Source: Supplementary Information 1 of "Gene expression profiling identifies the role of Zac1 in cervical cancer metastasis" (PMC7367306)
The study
The authors compare Zac1 (PLAGL1) expression across cervical tumour data sets and tissue samples, and overexpress mouse Zac1 in human cervical cancer cell lines to test what it does to the cells.

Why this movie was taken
It is a wound healing assay in CaSki cells. Cells were seeded on both sides of an Ibidi insert that leaves a 500 µm cell-free gap, transfected, grown for 24 h, then kept in 0.1% serum for 24 h before the assay to limit proliferation. Left panel: cells with the empty HA vector (control). Right panel: cells with HA-tagged mouse Zac1. Transmitted-light, label-free images with a 10x objective (Lumascope 620), stated as hourly for 24 h. Each panel has its own printed date and time; the left clock spans about 25 h, while the right clock reads earlier in the last frame than in the first, so it is unreliable for elapsed time. A small yellow scale label appears to read 10 µm.

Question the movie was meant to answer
Does expressing mouse Zac1 affect the migration of CaSki cells into the gap, compared with empty vector?

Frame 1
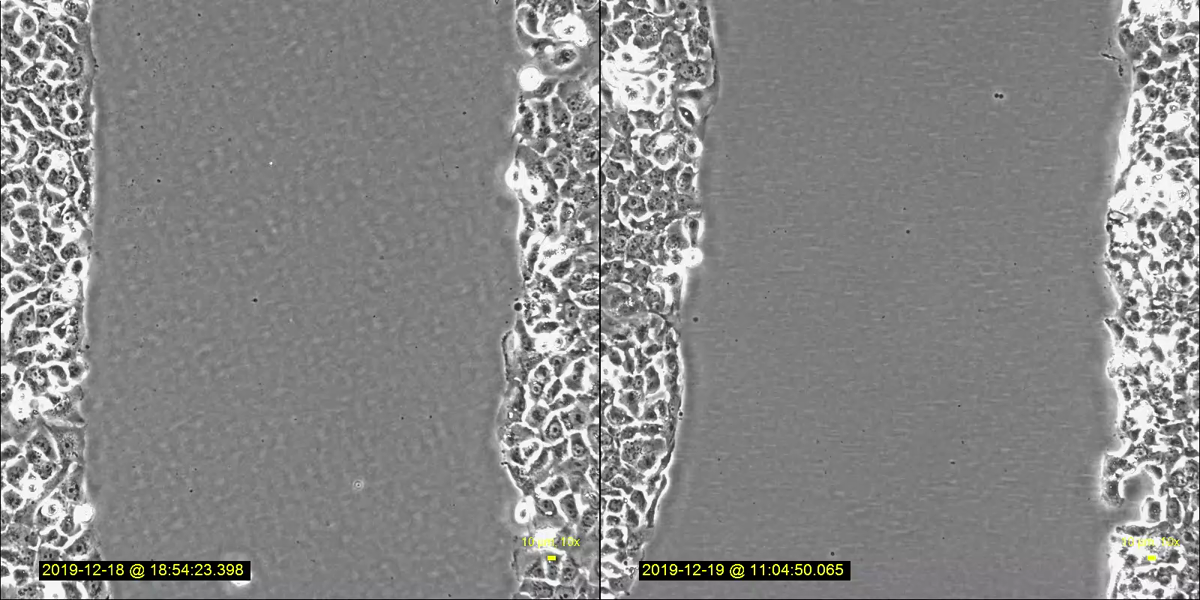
CaSki cells, an HPV16-positive cervical carcinoma line, grow as a cohesive epithelial sheet, and here two such sheets face each other across bare substrate. Lifting an insert frees their edges with less injury than a scratch. In other epithelia, leader cells at a new edge polarise toward the open space and push out actin-driven lamellipodia that grip the substrate through integrins; followers stay attached through cadherin junctions but also crawl with lamellipodia of their own (PMC8265563). Zac1 is a zinc-finger transcription factor known elsewhere to promote cell-cycle arrest and apoptosis (PMC5619815); the experiment asks whether it also changes this advance. Low serum limits division, so closure should mostly reflect movement, though it may also weaken the drive to migrate.

The sheets are still at their starting state. Cells in both panels are packed into polygons with visible nuclei and nucleoli, and the gaps are similar, about 490 µm wide. No spread cell lies in either, although a rounded, phase-bright cell or clump already rests inside the control-position gap, so loose cells can arrive there without crawling. The margins remain fairly straight, as the insert wall left them, with only a few flattened cells protruding slightly. Other rounded, phase-bright cells could be dividing, dying or loosely attached. The far sheet in the Zac1 position looks more crowded and phase-bright, with a small hole near its edge, perhaps from uneven seeding. Without a label, individual Zac1-expressing cells cannot be identified.

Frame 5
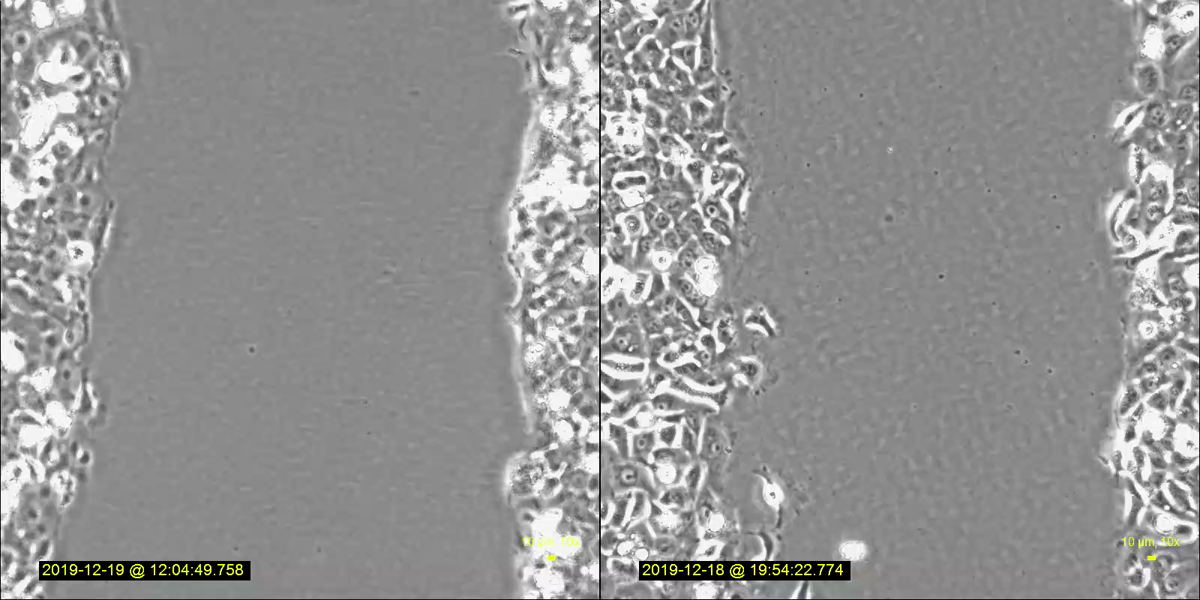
One culture is starting to loosen at its edge while the other has hardly moved, but the panels are exchanged between these frames. Each clock continues the opposite panel's series by one hour, and fixed marks on the substrate reappear in the opposite panel too, so left-to-left comparison would mislead. The crowded sheet with the small hole is therefore the one now in the control position.

Matched this way, the sheet now in the control position keeps its outline and gap width, as expected if its edge cells are still polarising or weakly motile. Its small hole, however, has closed: spread and rounded cells now occupy that spot, so these cells can fill a space of about a cell's width even while the main edge stands still. In the culture now in the Zac1 position, one margin has turned ragged and moved some 25 to 30 µm, and several edge cells sit apart in the gap, while the opposite margin has barely advanced. These cells have probably weakened their junctions and crawled out, though some may have been loosely attached. No Zac1 effect can yet be concluded.

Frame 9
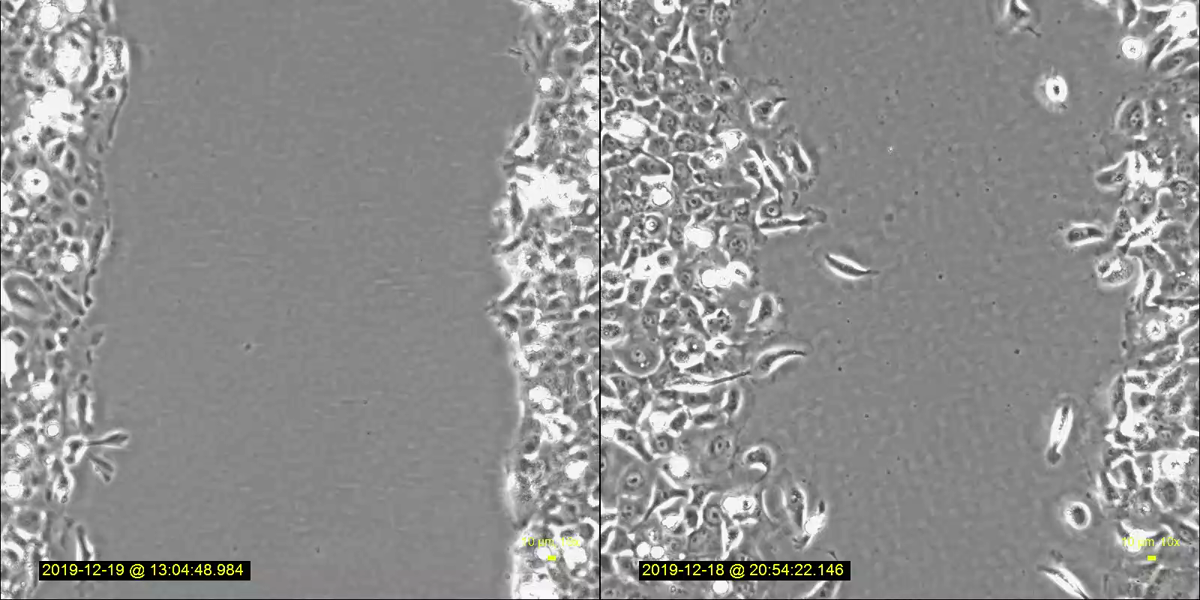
The culture in the Zac1 position has moved from a few loosened edge cells to active dispersal into the gap within about an hour. Both margins now take part: edge cells have stretched into spindles or wedges with tapered ends and thin, spread skirts, and several sit alone on bare substrate. The cobbled sheet behind them stays largely joined but has spread forward. Actin-driven protrusion, integrin grip and local release of cadherin contacts probably combine here. Elongated shapes favour crawling over drifting debris, though a few rounded cells may be loosely attached, and hourly sampling cannot trace where each came from.

The culture in the control position is only beginning to respond. Its margins become ragged as small protrusions appear, including a forked group of processes on one side, but the gap barely narrows, so polarisation is probably starting before net movement.

The panel arrangement has now held for two frames, making the opening frame the likely odd one. That would link faster dispersal with Zac1, provisionally.

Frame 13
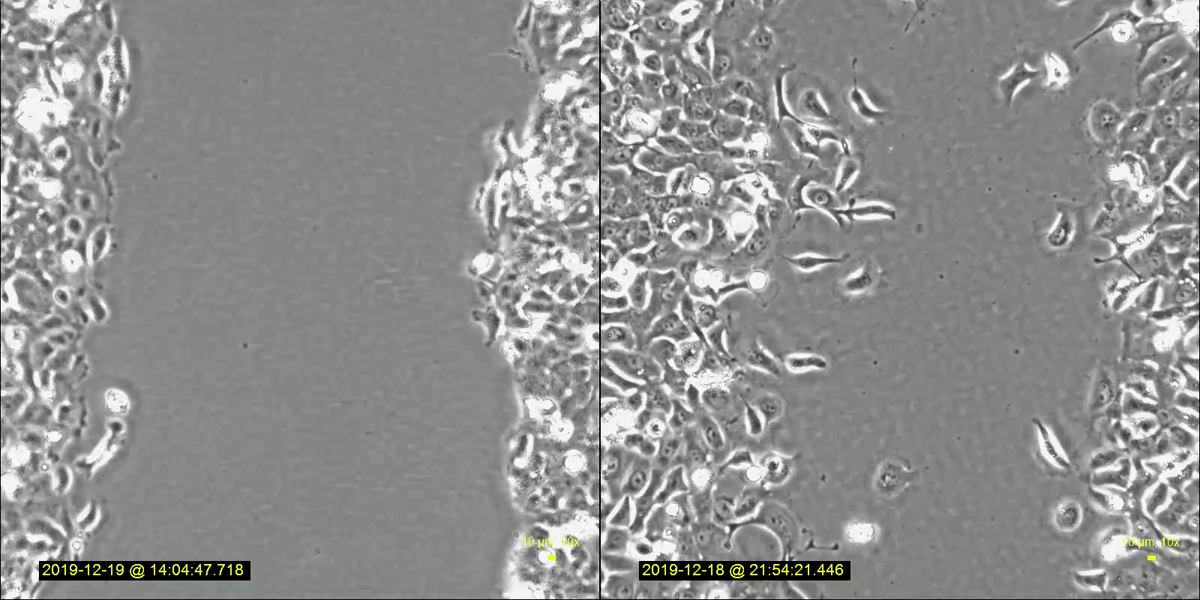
The culture in the Zac1 position keeps dispersing, with single cells now joined by short groups. From one margin, spindle cells have moved out with followers touching end to end, so some contacts probably persist while others let go. The leading cell of the last frame seems to have shortened and shifted only about a cell width, which suits slow crawling. A spread cell with a ruffled rim now sits well out in the gap; with no clear precursor nearby, it may have settled from the medium rather than migrated. The opposite margin changes less.

In the control position, edge cells remodel without closing the gap. The forked processes have given way to a thicker, elongated cell near a newly rounded one, suggesting protrusions that retract before gripping firmly; the far edge bulges only slightly.

The arrangement holds again, supporting the provisional Zac1 link. But the clocks suggest separate imaging sessions, so culture condition or cell density could also explain the difference.

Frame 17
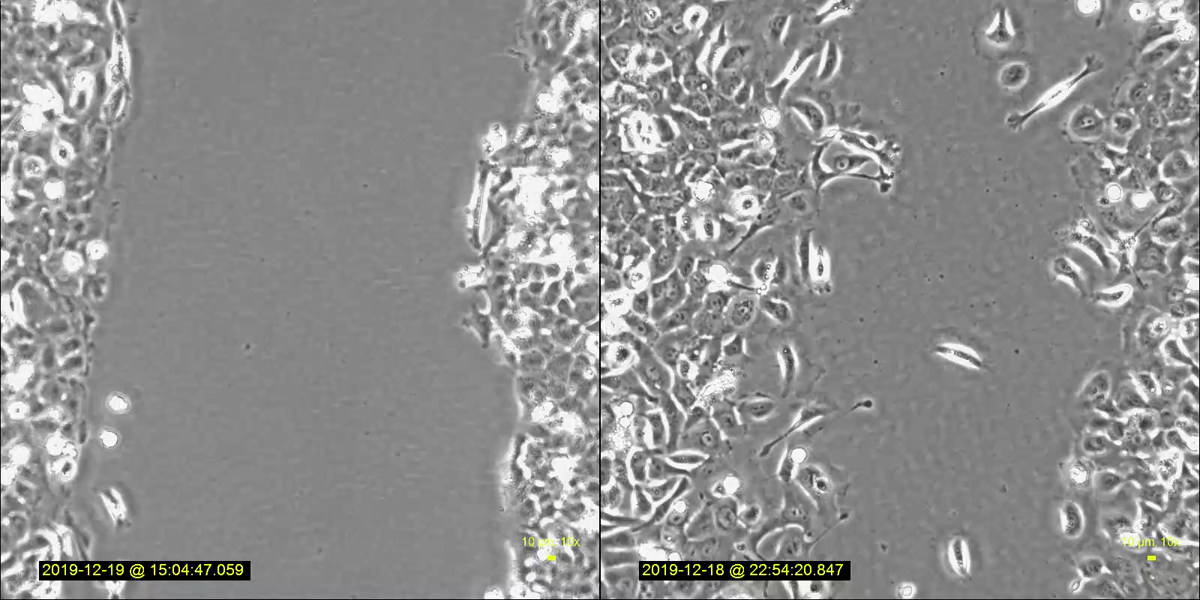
The culture in the Zac1 position keeps shedding cells into the gap, and some of them have now reached well beyond the sheet. Two isolated spindles lie far out on bare substrate, and another cell near the opposite margin has stretched into a bipolar form with flared ends, as if both ends grip before one lets go. A broad cell at the near margin pushes out a wide, forked front, probably an actin-rich protrusion, and cells behind it spread forward at lower density. The earlier ruffled cell has left its place.

Neither isolated spindle has a nearby precursor, so my slow-crawling reading is unsafe: these cells may have moved fast, or lifted off and resettled.

In the control position, the gap stays essentially unchanged. The elongated cell at one margin is gone, with a small rounded cell there now, suggesting retraction; opposite, a cell lies stretched along the edge rather than into the gap. The contrast persists, but the cause remains unproven.

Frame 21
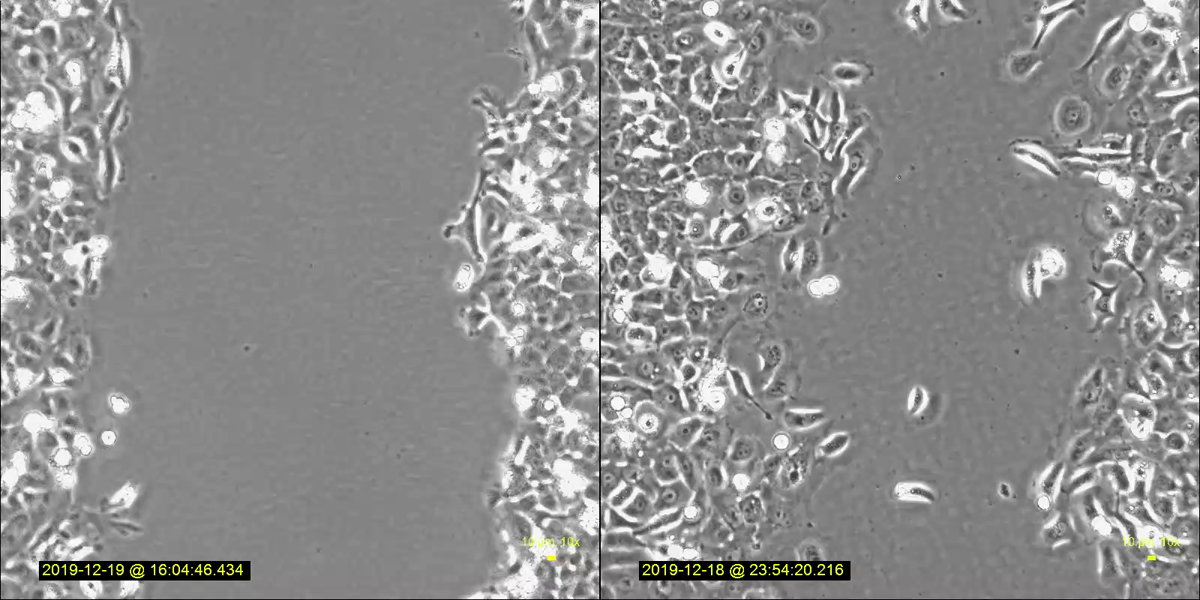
The culture in the Zac1 position keeps turning over its leading cells: protrusions form, let go and are replaced, while the area cells cover grows only slightly. The wide forked cell at the near margin is no longer recognisable, and a bundle of narrow spindles occupies that edge, while the cells behind remain a joined, cobbled sheet. The opposite margin now contributes more, with long cells reaching from it into the gap. Two isolated spindles still lie far out; if they are last frame's pair, they shortened and moved roughly 70 to 100 µm. That would be several times the slow crawl suggested earlier for a leading cell, and hourly sampling cannot prove identity, so fast crawling and lifting off to resettle both remain open. A round, phase-bright doublet near the edge could be a cell finishing division, since low serum limits proliferation without abolishing it, or two loosely attached cells.

In the control position, a cell previously lying along the margin now sends short, branched processes into the gap, so its edge can protrude. The sheet still gains little ground, so the contrast holds.

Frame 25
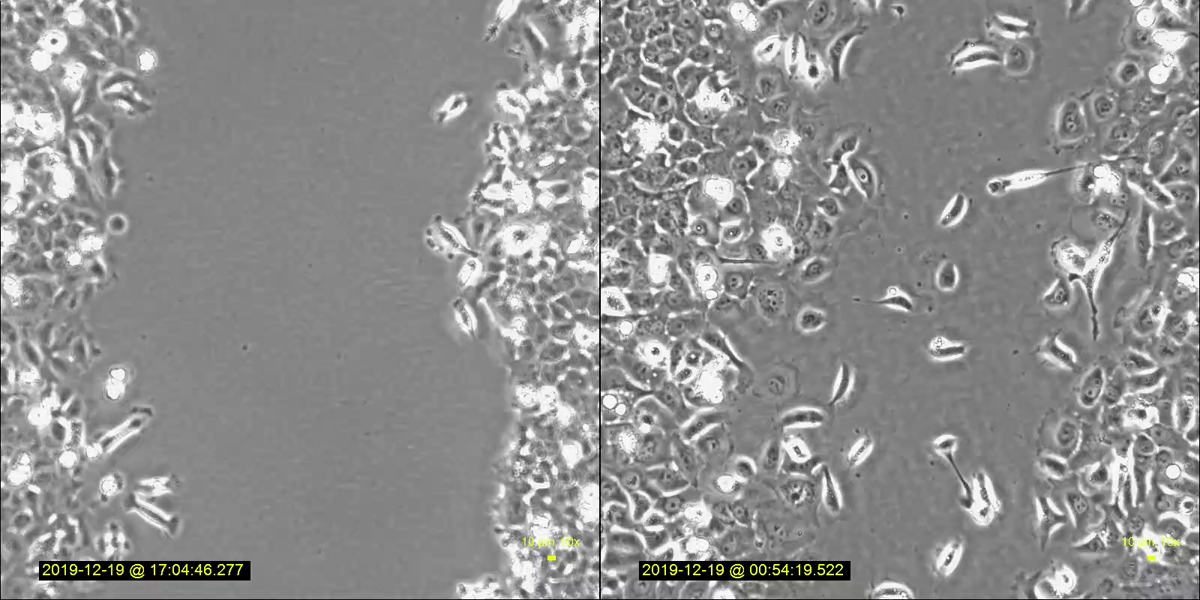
The culture in the Zac1 position now fills its gap by recruiting many cells rather than advancing as a front: isolated cells in mid-gap have risen from a few to roughly eight or more in an hour. Several show strong front-rear polarity. One leaves the far margin with a thick leading body and a thin tail still reaching back to the sheet, and another pair in the gap is linked by a long thin process. Such tails probably form when the front pulls ahead before rear adhesions release. The phase-bright doublet is gone, and flattened cells now lie nearby; daughters respreading would fit, but so would reattachment. Behind the edge, cells stay joined but flatten and spread.

The control position is now mobilising too: a small group projects from one margin, a single cell sits free beyond it, and elongated cells point out from the opposite margin. Its response therefore looks delayed rather than absent, although its gap remains largely empty, so the difference may be partly one of timing.

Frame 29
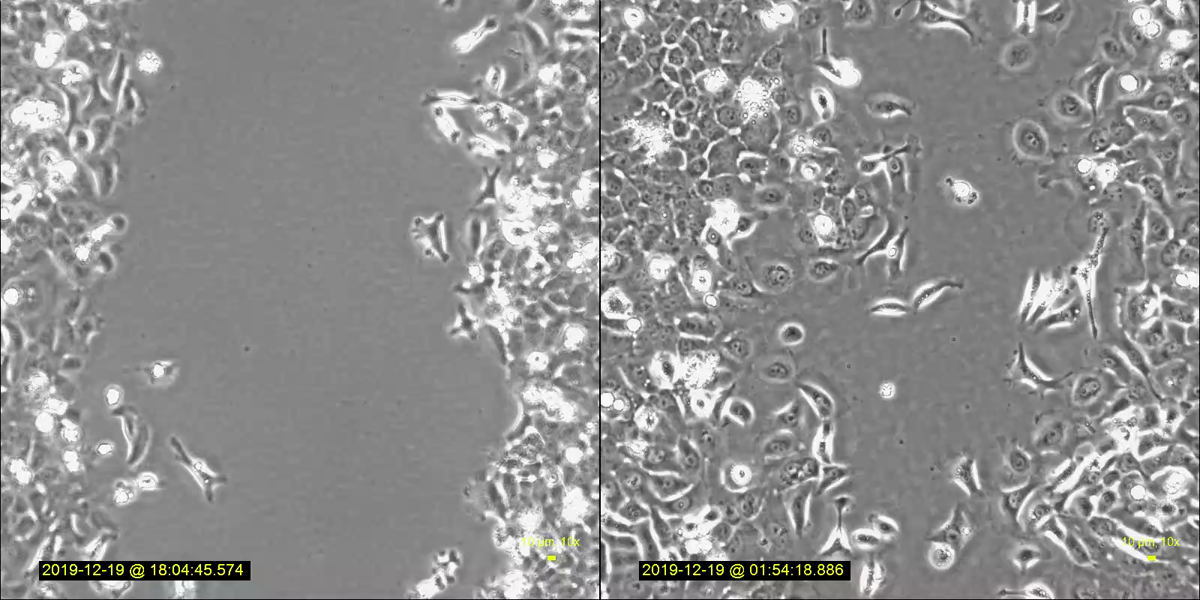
The culture in the Zac1 position keeps filling its gap, but by exchange of cells rather than by each holding its ground. Most mid-gap cells of an hour ago are no longer where they were, yet the cells together cover more of the gap, from about half to nearly 60%, and more of its centre too. Part of the gain is at the near edge, which carries stretched, branched cells touching one another beyond a joined group, while spindles cluster at the far edge. Scattered cells probably crawl without lasting direction and re-form contacts on meeting, though some may have detached. Within the near sheet, one phase-bright body has become surrounded by many small vesicles, which suggests a dying cell breaking up. The long-tailed cell is gone; a rounded, phase-bright cell with small dark knobs now sits nearby. It may be that cell after releasing its tail, or another one rounding for division or blebbing towards death.

The control position keeps mobilising. A multipolar cell now stands clear of one margin, with a smaller spread cell nearby, and angular cells protrude from the other. This supports delayed rather than absent motility, yet most of its gap stays empty.

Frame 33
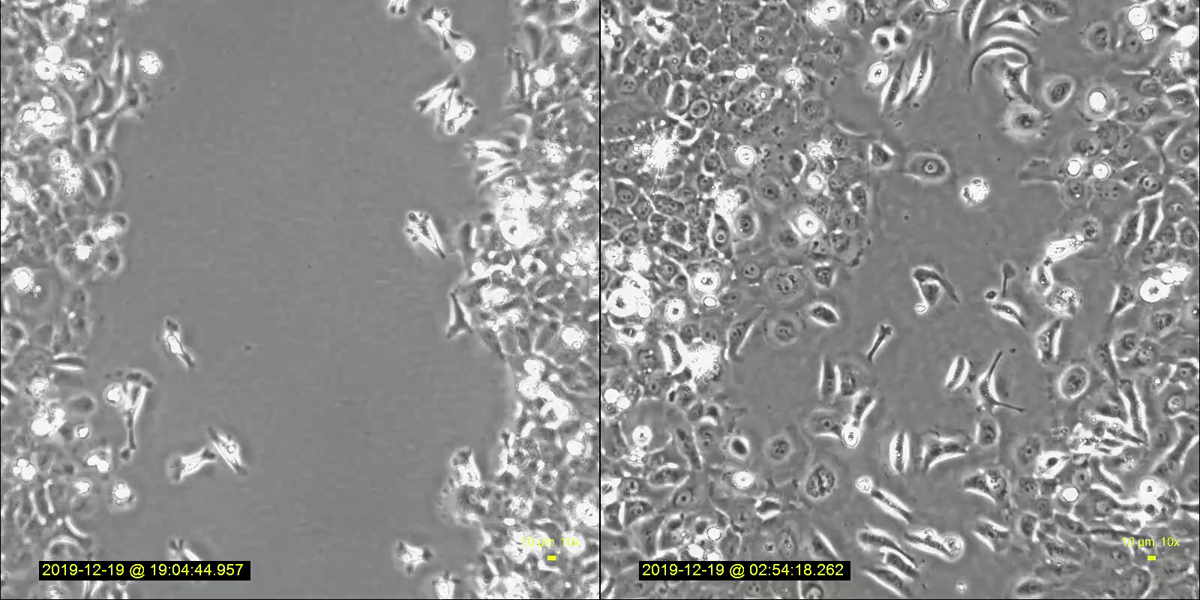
The culture in the Zac1 position is now advancing in two ways at once. Along part of the near margin, the joined group spreads as a broad, thin-edged front, and the branched cells that stood just beyond it have moved off or flattened into it. Such a front probably reflects neighbours that keep their junctions while sharing a lamella. Further along, separate spindles and wedge-shaped cells pack the gap, nearly bridging it there, though they point in varied directions. The spindle cluster at the far edge has broken up, so contacts there are short-lived. Division probably adds cells as well: at the edge of the gap two equal, rounded cells lie pressed together, each with a compact dark centre, as sister cells do just after mitosis. The knobbed round cell remains rounded an hour later, making brief tail retraction less likely and death or loose attachment more plausible, though a long mitosis is not excluded.

The control position is shedding more cells from both margins, singly and in pairs, several with flared fronts and tapered rears. This strengthens the case for delayed motility, but its mid-gap stays empty, so the contrast in coverage remains, with its cause unproven.

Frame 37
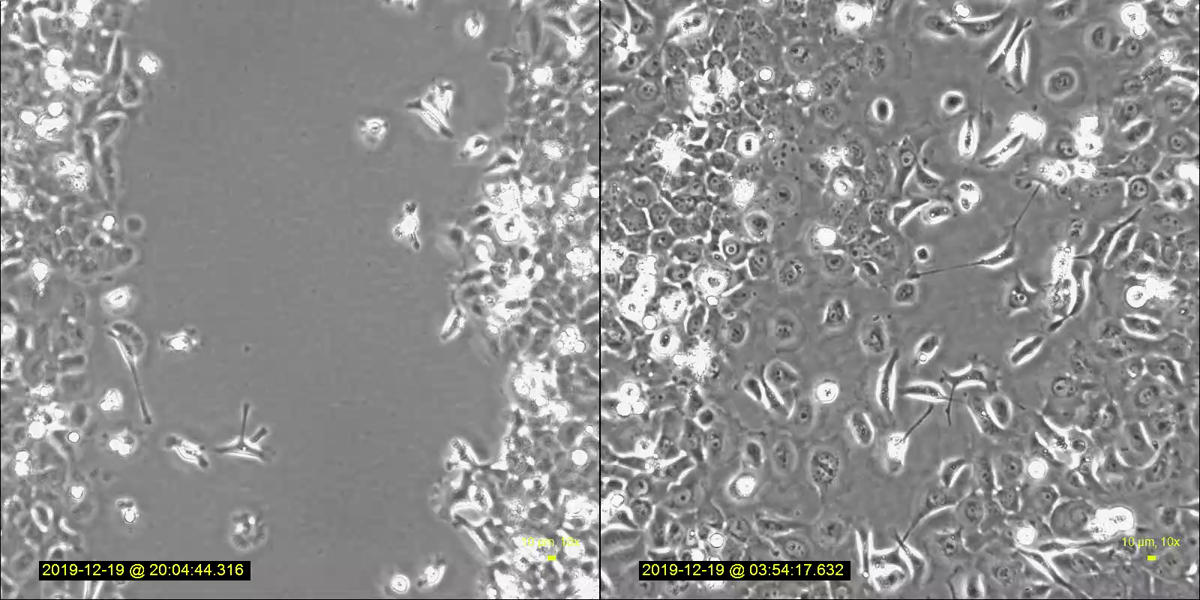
The culture in the Zac1 position now spreads its loose cells more evenly through the gap, covering roughly two thirds to three quarters of it, so the bare substrate is breaking into small patches. Mid-gap, a cell has drawn out two very thin processes in different directions, each ending near cells on opposite sides. These are probably adhesions that have not released while the body moved or contracted, though exploratory protrusions are possible. Near-margin cells that were rounded or separate now meet as angular neighbours, which suggests contacts re-form. Division continues in low serum: within the near sheet, a cell that was already round an hour ago now shows a dark bar inside a bright ring, the appearance of a metaphase plate seen edge-on. The knobbed round cell looks different. It has barely moved, its dark lobes sit at its rim and have changed in number and place over three frames, so blebbing or death is more plausible than division.

In the control position, free cells change shape more than they advance into the gap. One becomes three-armed. A fan-fronted cell with a long tail stays polarised along the margin; if it is last frame's similar cell, its front moved about 50 µm parallel to its sheet, so it crawls well but is not steered outward. A few more cells stand free, but only about a fifth of the gap is covered and its centre stays empty, so the contrast holds.

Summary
CaSki cells in both cultures begin as joined epithelial sheets facing about 490 µm of bare substrate and enter it mainly by loosening from the edge, not by advancing as one front. Paired clocks and fixed substrate marks show the panels exchanged after the opening frame; each culture is followed for about 9 h, not 24 h.

The faster culture (18:54 to 03:54) starts with a clean margin. By 2 h its edge cells have become spindles and some stand alone. By 3 to 4 h single cells lie near mid-gap, and by 7 h these have changed places, some touching again, while coverage keeps rising. At 9 h separate cells and small groups cover roughly two thirds to three quarters of the gap while joined cells behind spread forward. A probable sister pair at 8 h and a metaphase-like cell at 9 h show that low serum has not stopped division.

The slower culture (11:04 to 20:04) fills a small hole in its sheet within 1 h, remodels its margins at 2 h, extends branched protrusions by 5 h, and releases single cells by 6 to 7 h. At 9 h about a fifth of its gap is covered and its centre is still empty. Actin protrusion, integrin adhesion and partial release of cadherin contacts probably drive both responses; none is labelled.

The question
The movie answers only partly. With left as control and right as Zac1, as stated and as displayed in every frame except the first, Zac1 expression accompanies faster, more dispersed entry into the gap. The frames at left clocks 13:04, 16:04, 18:04 and 20:04 show this, at matched times from each culture's first image of 2, 5, 7 and 9 h. The study's companion wound movie keeps its panels in place and also has the right-hand culture narrowing its gap while the left does not, which fits that order without proving it. If the opening frame has the correct placement, the conclusion reverses, so the file order needs checking. Even with correct labels, there is one field per condition, the cultures differ in crowding, and transfection is invisible. The slower culture's imaging began 16 h after the faster one's; if both were prepared together, it had longer in low serum. Neither joined sheet closes its gap, and causation by Zac1 is not shown.

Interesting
First, cells in the faster culture leave as single spindles while those behind stay cobbled, then meet again. This could be partial, reversible loss of epithelial character. I am confident of the dispersal, not of the mechanism. Live E-cadherin imaging with a Zac1 reporter, plus vimentin staining, would test it.

Second, isolated cells lie about 200 µm from the nearest starting margin by 3 to 4 h, implying at least 50 to 70 µm/h on average if they crawled from there. Some may instead have detached and resettled, and a rounded, phase-bright body already lay in this gap in the first frame. Confidence is low, because hourly frames cannot link identities. Imaging every few minutes with labelled nuclei, and washing away loose cells, would separate these routes.

Third, division and probable death occur side by side. The sister pair and metaphase-like cell belong to the faster culture, notable if it expresses a factor known for cell-cycle arrest, though these cells may not be transfected. Rounded, lobed cells appear in both gaps by 7 to 9 h; changing lobes at the rim favour blebbing or death in the one followed longest, but the fate is not shown. A histone marker with a Zac1 reporter, annexin V and a caspase reporter would separate these, with counts per condition.

